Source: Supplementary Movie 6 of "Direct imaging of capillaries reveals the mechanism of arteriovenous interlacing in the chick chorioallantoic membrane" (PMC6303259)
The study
The authors film the blood vessels of the chorioallantoic membrane (CAM), a thin vascular membrane outside the embryo, in live chicken embryos grown shell-less in plastic cups at 37 °C. They ask how arteries and veins come to be arranged relative to each other.

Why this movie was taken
It follows one zone of the CAM close to an arteriole, including the capillary mesh between arteriole and venule. No dye, stain or drug is used. Each frame is computed from a short video (typically 50-300 images, registered and then combined), with red blood cells as natural tracers: bright means vessels carrying moving red cells; vessels without flow are not shown. Single greyscale panel, magnification 3.2X, 12 frames covering 7 h (about 38 min apart if evenly spaced; the interval is not stated). No clock, scale bar or labels are printed. The embryo's age, and which vessels are arterioles or venules, are not marked.

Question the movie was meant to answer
Do the capillary mesh and the larger vessels in this zone change in shape, size or position over several hours, and if so where?

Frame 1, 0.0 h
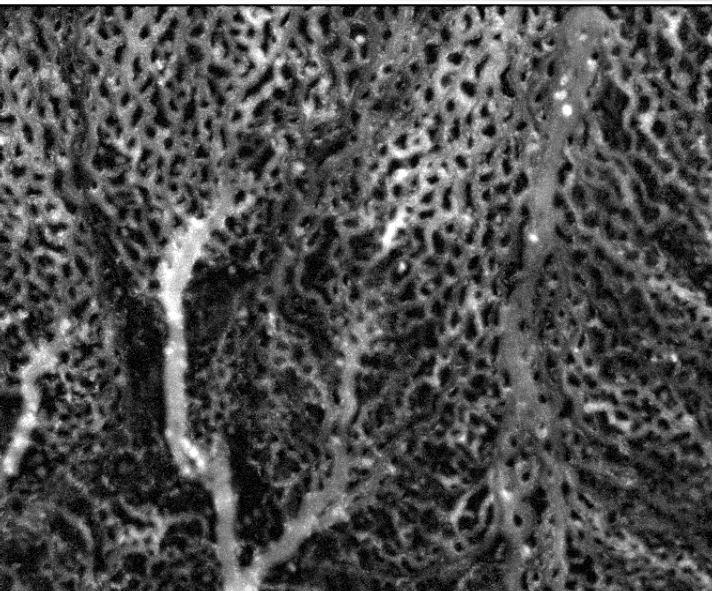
The chorioallantoic membrane is the chick embryo's breathing organ: arterioles bring blood from the embryo, a flat capillary mesh spreads it beneath the shell-side surface for gas exchange, and venules collect it. The mesh is a honeycomb of endothelial tubes around small tissue islands, here the many dark spots, and it is also the material from which larger vessels are remodelled, through flow-dependent widening, pruning and splitting. Because moving red cells are the only tracer, a dark patch may be tissue without capillaries or capillaries without flow.

At the start, most of the mesh is perfused, but its form varies. It is rounded and dense at the upper left, and elongated beside the long vessel on the right, where capillaries slant into the trunk and the trunk divides around islands further down. That convergence suggests a collecting venule. The forked vessel in the lower left half is probably the arteriole: its strongly perfused left branch opens into the mesh at its tip, yet runs between dark strips with few visible side connections. Arterioles thus probably feed capillaries mainly at their ends.

One frame cannot give flow direction, so both identities are provisional. The hours ahead test whether mesh and vessels are stable or remodel, particularly along those poorly perfused borders.

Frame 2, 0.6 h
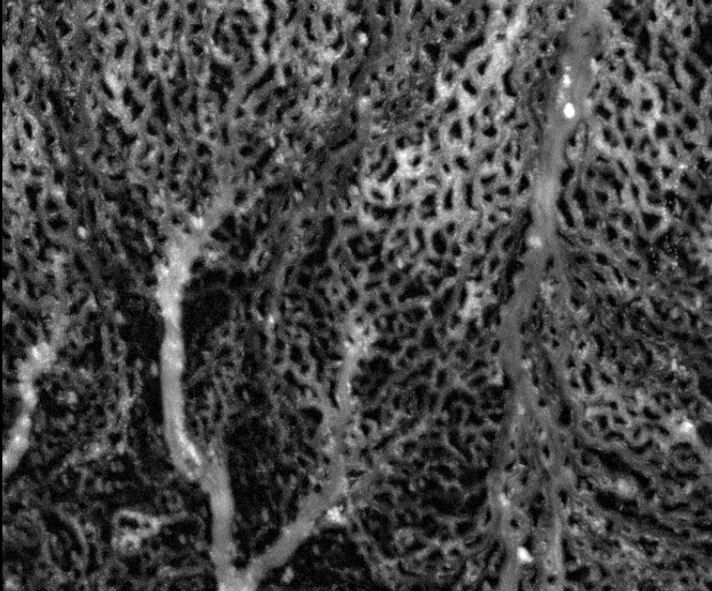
The vessel layout holds over this first interval, while perfusion shifts within the mesh. The presumed arteriole keeps its course and fork, and the dark borders along its left branch remain. Left of the presumed venule, many individual tissue islands can still be recognised, so the capillary tubes there have largely kept their connections.

The clearest change is on the venule's right flank near the top, where a patch without visible flow now contains several perfused loops and rounder islands. Endothelial cells are unlikely to have built all those loops in about 40 minutes; more probably, red cells entered capillaries that already existed, as small pressure differences rerouted flow. A change in focal plane could contribute, since this side also looks sharper.

Further down, a thin dark gap now marks the venule's left edge more clearly. It could be early loss of flow in the adjoining capillaries, but one interval cannot separate that from sharper focus.

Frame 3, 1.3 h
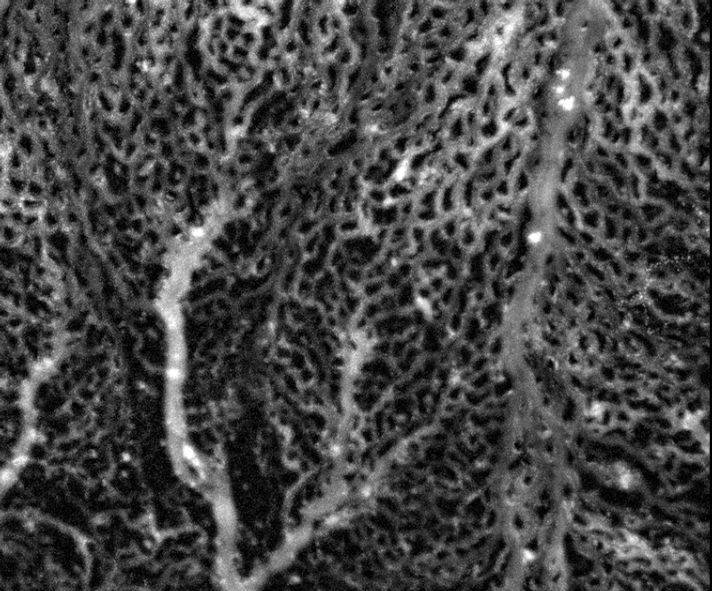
The capillary bed beside the presumed arteriole is redistributing its flow, while the arteriole and venule keep their routes. Right of the left branch's upper bend, thin capillaries now cross tissue that looked almost empty, and a fine side connection appears on its left flank. Lower down, mesh just above the fork has dimmed, leaving a dark strip. With gains and losses so close together, red cells are probably switching among existing capillaries; sharper focus may reveal some tubes but does not readily explain the local loss. The dark borders are therefore at least partly sparsely perfused mesh, and my earlier picture of an arteriole with few side connections was too strict.

The right branch now shows a clearer slanting offshoot toward the venule, and islands below it are better outlined. This path was already faintly present, so it is probably better filled or better focused rather than newly grown. The gap along the venule's left edge has not widened, which weakens the idea of progressive flow loss there.

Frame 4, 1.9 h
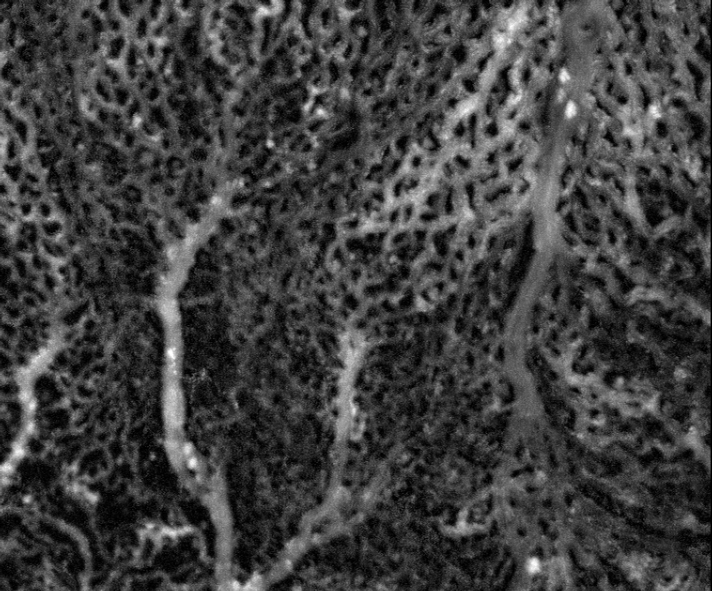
The membrane is expanding while its vessel pattern stays connected. Over this interval matched tissue islands and vessel landmarks move apart, adding about 3% to the mesh area, more than in the first 1.3 h together. The mesh between the middle arteriolar twig and the venule takes part, so the tissue is probably growing or being stretched there. A change in magnification cannot yet be excluded.

The region between the twig's tip and the upper venule holds its brightness while the rest of the field dims, and its capillaries look like broader, aligned channels slanting into the venule. Relatively more red cells may be taking these routes, but widening is not shown.

Around the left arteriole and above the fork, capillaries give way to even grain. The fading of the right branch's offshoot and of the fine left-flank connection therefore cannot be read as lost flow. The venule's lower limbs blend into a fan of streams converging on the trunk, which fits a collecting role, although they too are blurred. A dark gap has become clearer along its middle left edge, so my dismissal of flow loss there was premature.

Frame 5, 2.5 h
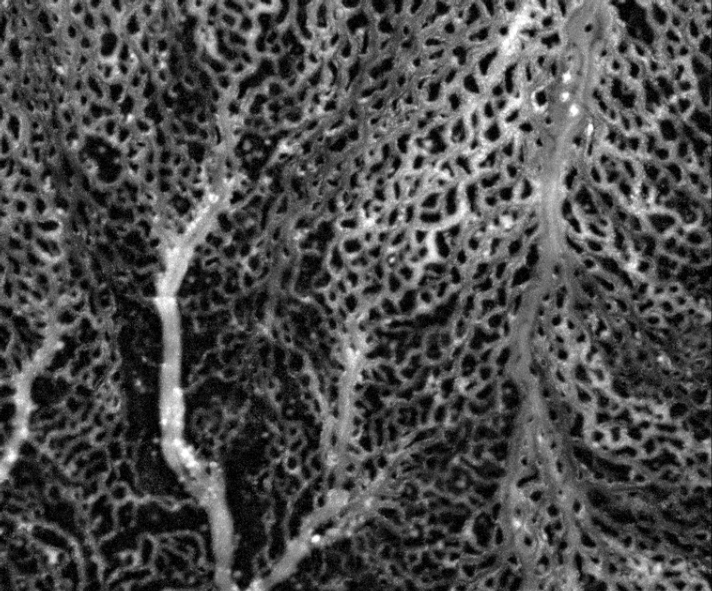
The membrane keeps expanding: its mesh is now about 9% larger in area than at the start, and the patch between the middle arteriolar twig and the venule about 13% larger. Because the same islands can still be matched, the existing honeycomb is probably being enlarged, not rebuilt. The expansion also carries the arterioles along, and the fork has left the field, so its two branches now enter separately.

The capillary bed appears as a continuous, perfused honeycomb from the arteriolar tips to both flanks of the venule. Sharper focus probably reveals most of it, and the aligned channels near the upper venule resolve into ordinary mesh. Capillaries join the venule between elongated islands, breaking up the dark gap on its left edge, which argues against progressive flow loss. Its lower limbs are strands around islands, as if the vein were assembled from mesh; fusion of capillaries into venules has been filmed in other chorioallantoic membranes (PMC8669669).

The left arteriole's tip now continues as a bright column of capillaries farther into the mesh. Its trunk keeps dark borders even in this sharp view, with only sparse thin capillaries reaching in, which supports a perfusion-poor sleeve.

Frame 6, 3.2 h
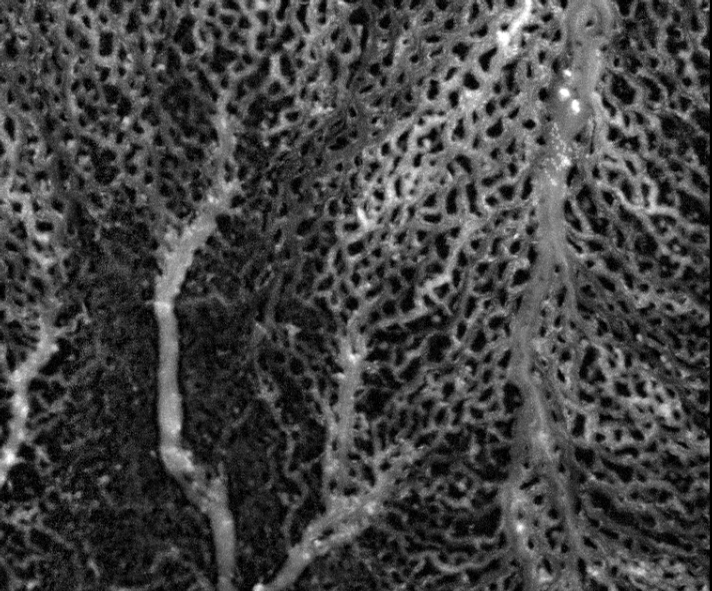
Flow between the middle arteriolar twig and the venule is now favouring one route within the mesh. From the twig's tip, a bright, stepped channel bends around tissue islands and climbs toward the venule's left flank. Part of this region already held brighter segments, so red cells are probably using linked existing capillaries rather than a newly sprouted vessel. The mesh around it has grown by about a further 2% in area, continuing the expansion.

Around the arteriole's left branch, the honeycomb on both flanks dissolves into even grain, although the trunk keeps its course. Because capillaries on both sides fade together into the same texture, local loss of image quality is more likely than closure or pruning, and the apparently broader sleeve should not be trusted. One thin capillary still shows on the right at the trunk's upper bend, with a short stub opposite and a brighter band across the trunk between them. It may pass over or under the arteriole rather than branch from it.

The venule looks smoother and has a clearer tributary on its right side, without a measurable change in width.

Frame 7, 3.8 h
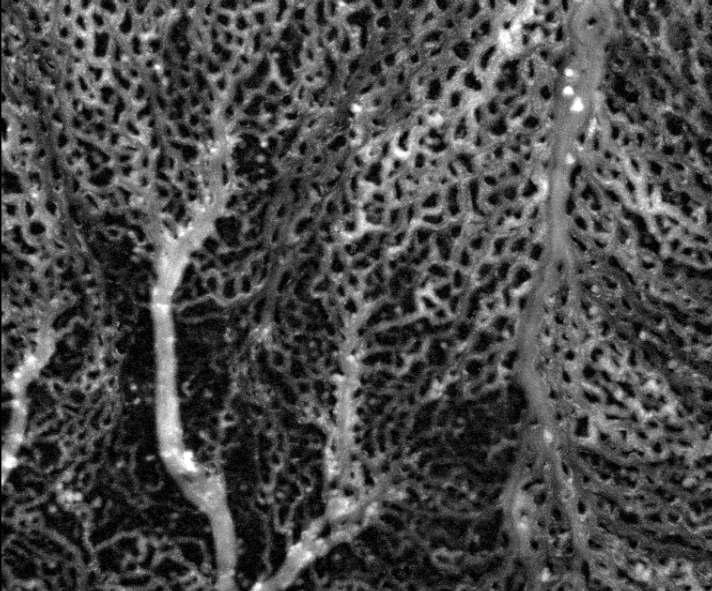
Capillaries around the arteriole's left branch are visible again, so the loss at 3.2 h was not pruning and probably reflected image quality more than flow. Honeycomb loops have returned on its lower left, and on its right the thin capillary at the upper bend now runs into a row of loops. A stub lies opposite, so this capillary may cross the arteriole rather than be fed by it. The dark sleeve persists along the straight trunk, sharply bounded, so arterial blood probably still reaches the mesh mainly at the tip. There the arteriole splits into two arms that open into capillaries around islands, consistent with an arteriole continuous with, and perhaps assembled from, mesh.

Visible perfusion has fallen between the right branch's tip and the venule's lower left flank, where the mesh has become a dark patch while capillaries just above and across the venule stay crisp. Local derecruitment is likely, though tissue tilt could contribute. The stepped channel from the middle twig is less continuous, but its brightest segment stays at the same site, so the route persists.

The left arteriole and venule now lie about 6% farther apart than at the start, and the venule has not broadened. The mesh between them is expanding more than the vessels.

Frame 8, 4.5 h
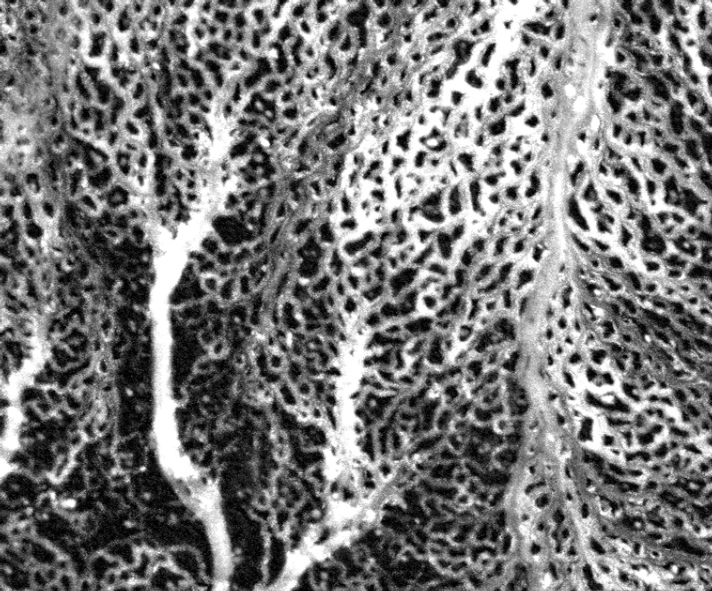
Capillaries beside the venule's lower left flank are carrying red cells again: the patch that was dark at 3.8 h is now a fine honeycomb reaching from the right branch's tip toward the vein. So much mesh is unlikely to have been built in 40 minutes, so its tubes were probably intact but poorly perfused or out of focus. The whole image has higher contrast now, so the brighter arterioles and upper mesh do not by themselves show increased flow.

The membrane expands by nearly 3% in area over this interval. Since the start the mesh as a whole has gained about 16%, and the patch between the middle twig and the venule about 21%. This unevenness suggests that the tissue itself is swelling, rather than the view merely being magnified.

Right of the arteriole's left branch, below the upper side capillary, a chain of loops around small islands occupies tissue that showed only fragments before. Capillaries are probably refilling; new growth is possible but untested. The strip hugging the trunk, especially on its left, stays nearly empty, and the trunk keeps its course and approximate width.

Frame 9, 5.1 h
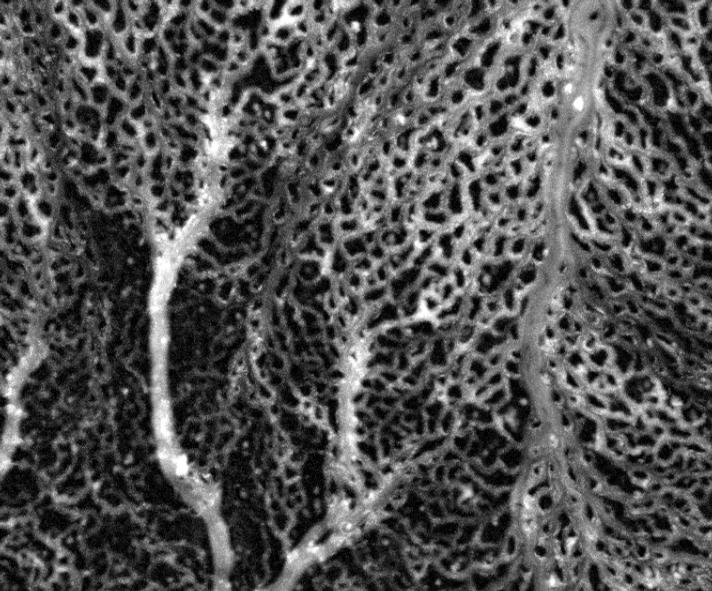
The capillary mesh keeps its framework while flow opens and closes at single links. Between the middle twig and the venule, most islands can be matched one to one, including the row of elongated ones, so any remodelling is local. One of these islands, previously crossed by a faint band, is now divided by a distinct capillary. Nearer the venule, thin capillaries that separated several islands have disappeared, leaving one larger dark patch with a bright spot inside. Red cells have probably entered one link and left others; splitting and pruning would begin this way, but only persistence would show them.

The whole image is dimmer, so the mesh has not necessarily lost flow. Against that dimming, the path from the middle twig's tip stands out and ends in a bright junction, suggesting preferred filling. The loops right of the arteriole's left branch have faded again, so they were probably intermittently perfused rather than newly grown, and the dark sleeve persists.

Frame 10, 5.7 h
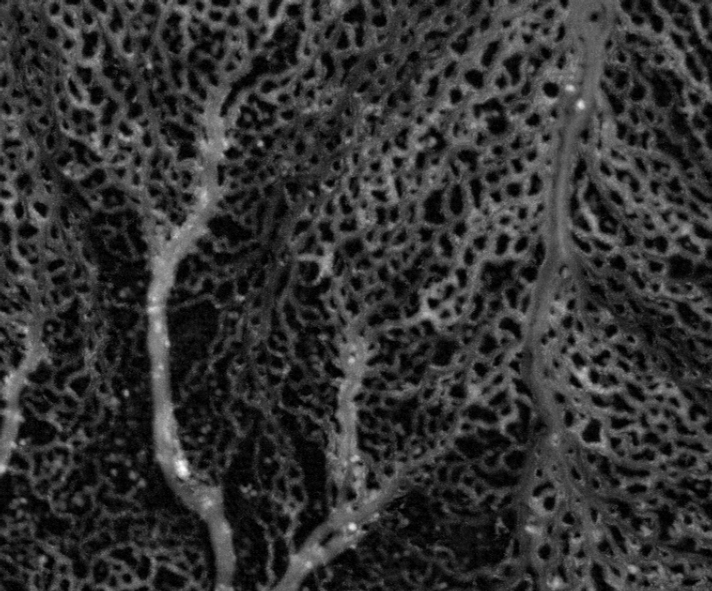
Capillaries around the arteriole's left branch are refilling on both sides, while flow has dropped out elsewhere. The thin capillary at the upper bend again runs into a row of loops on the right, and a faint one reaches the trunk on the left at nearly the same level, with a bright spot on the trunk between them. They may be one capillary crossing the arteriole, and its repeated return at one site points to a lasting tube. Thin loops now lie inside the upper sleeve, where almost nothing was visible before. The sleeve therefore probably contains poorly perfused capillaries, although the block just below that capillary stays empty.

Below the right branch, mesh toward the venule's lower left flank has darkened again. The dark area lies mostly lower than the one at 3.8 h, so neighbouring patches drop out at different times; overall dimming and tilt could contribute.

The middle twig's bright junction persists, strengthening the case for a preferred route. Near the venule, the enlarged dark patch also persists, so pruning remains possible but unproven. The main vessels keep their courses, but the left arteriole and venule are now about a tenth farther apart than at the start.

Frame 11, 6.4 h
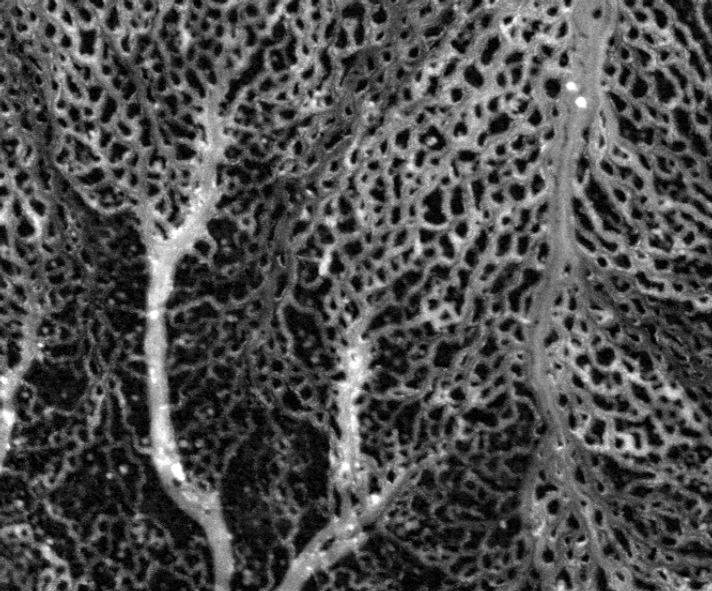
Capillaries beside the arteriole's left branch are now visibly perfused along much of its length, including the block below the upper side capillary that I described as empty. That capillary persists at the same site, with a link on the opposite flank. Below it, several finer links reach the trunk on both flanks, and on the left a group of slender strands extends down to the trunk's lower bend. The sharper, higher-contrast image probably reveals some of this, but the detail shows that the sleeve contains sparse capillaries. Whether these links open into the trunk or pass across it cannot be told here. The tip mesh remains denser and brighter. New sprouts are possible, but intermittent flow fits the earlier reversals better.

The membrane expands by another 2-3% in area. Between the middle twig and the venule the number of visible islands is about the same as at 2.5 h, so islands and the tubes around them are probably enlarging together.

Mesh toward the venule's lower left flank is visible again, so its tubes were probably intact. Near the upper venule, thin capillaries appear to cross the enlarged dark patch, which weakens the case for pruning.

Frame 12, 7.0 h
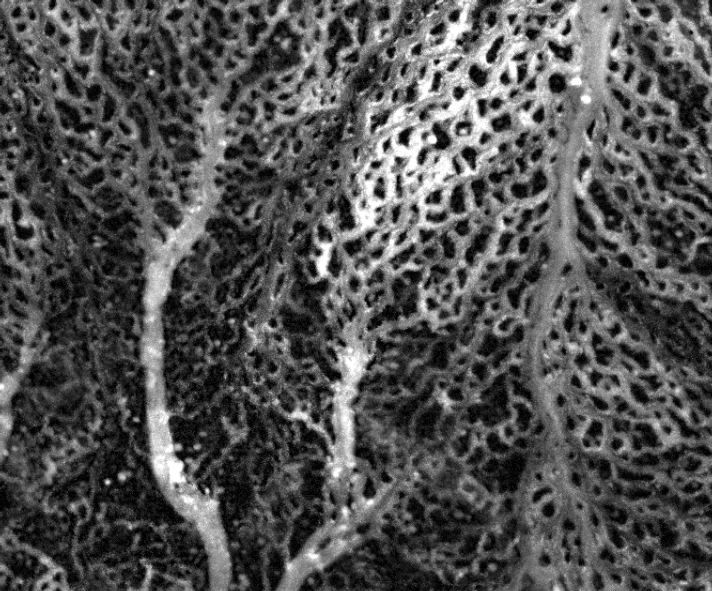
Flow in the mesh between the middle arteriolar twig and the upper venule has strengthened. Capillaries there are about 40% brighter, but neither the left arteriolar trunk nor the venule brightens with them, so more moving red cells are likely; uneven illumination could contribute. Most islands still match, so this is mainly redistribution. A large notched island is now split by a distinct capillary, while a link near the twig's tip has faded; intermittent flow could explain both.

Around the left branch, the fine links are mostly indistinct again, and mesh near the venule's lower left flank has turned hazy; poorer focus may explain both. A side capillary now stands out on the middle twig's left flank.

Over seven hours the clearest lasting change is expansion. The tracked mesh has gained about 24% in area, and the patch between the middle twig and the venule about 30%. Across their width, the venule and its margins have spread by only about 5%, against 16% for that patch, and the left arteriole's trunk has not widened. The vessels keep their courses while the mesh swells between them, so the venule is relatively squeezed. Durable splitting or pruning remains unproven.

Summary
Arterioles deliver blood into a capillary honeycomb, and the venule collects it through many small confluences; these identities rest on form because flow direction is not visible. The main lasting change is that the membrane swells. Matched islands and vessels move apart almost steadily, so mesh area is about 9% larger by 2.5 h, 16% by 4.5 h and 24% by 7.0 h. The mesh between the middle twig and the venule gains most, about 30%. The larger vessels keep their courses without clear widening, so they are carried apart as the mesh expands between them.

On top of this, visible perfusion keeps changing. Mesh toward the upper venule brightens relative to the field at 1.9 h and strongly at 7.0 h. Neighbouring patches beside the venule's lower left flank dim at 3.8 and 5.7 h and return. Capillaries beside the left arteriole come and go at the same sites, so they are probably lasting tubes; at 3.2 h their loss is mostly image quality. A perfusion-poor sleeve persists along that arteriole.

The left arteriole's tip, a single curved end at 0.0 h, continues as a bright column into the mesh by 2.5 h, has two arms by 3.8 h, and keeps the longer arm to 7.0 h. It probably lengthens by recruiting capillaries.

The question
Yes: the mesh changes in size and position, most between the middle twig and the venule. That patch stretches about 16% across and 12% along the vessels. The venule with its margins spreads only about 5% across, and the left arteriole does not measurably widen, so the venule is relatively squeezed between swelling domains. The left arteriole and venule end about 12% farther apart, and the fork leaves the field by 2.5 h. Shape changes at single links and islands, without proven splitting or pruning, and much of the changing brightness could be flow or focus. The strongest case for a changed vessel is the left arteriole's tip.

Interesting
1. The mesh swells more than the vessels crossing it. Uneven expansion argues against a magnification change alone, but growth and passive stretch are not separated. Twig-to-venule island number is about the same from 2.5 to 7.0 h, so islands and tubes probably enlarge together. Another zone filmed in this study also expands, by 12-16% in each direction over 12 h. The membrane as a whole grows fastest between days 8 and 13 (PMC4821564), yet central mesh in another study kept a constant area (PMC8669669). Tracking surface beads, with proliferation labelling, would test this. Confidence in the expansion is high.

2. The arteriolar tip gains arms that follow the mesh. Capillaries carrying more flow may become arteriole, as capillaries fuse into vessels elsewhere in this membrane (PMC8669669). Brighter filling is fairly certain; wall remodelling is not. An injected plasma tracer with endothelial and smooth-muscle labelling would separate new calibre from better filling.

3. A dim, smooth strand runs between the left arteriole and middle twig, clearest at 3.8 and 5.1 h, recurring at 7.0 h. Slanting capillaries join it, and in another zone of this study dim venules alternate with bright arterioles, so it is probably a small venule; a deeper vessel remains possible. Red-cell velocity maps and depth-resolved imaging would give its direction and layer.

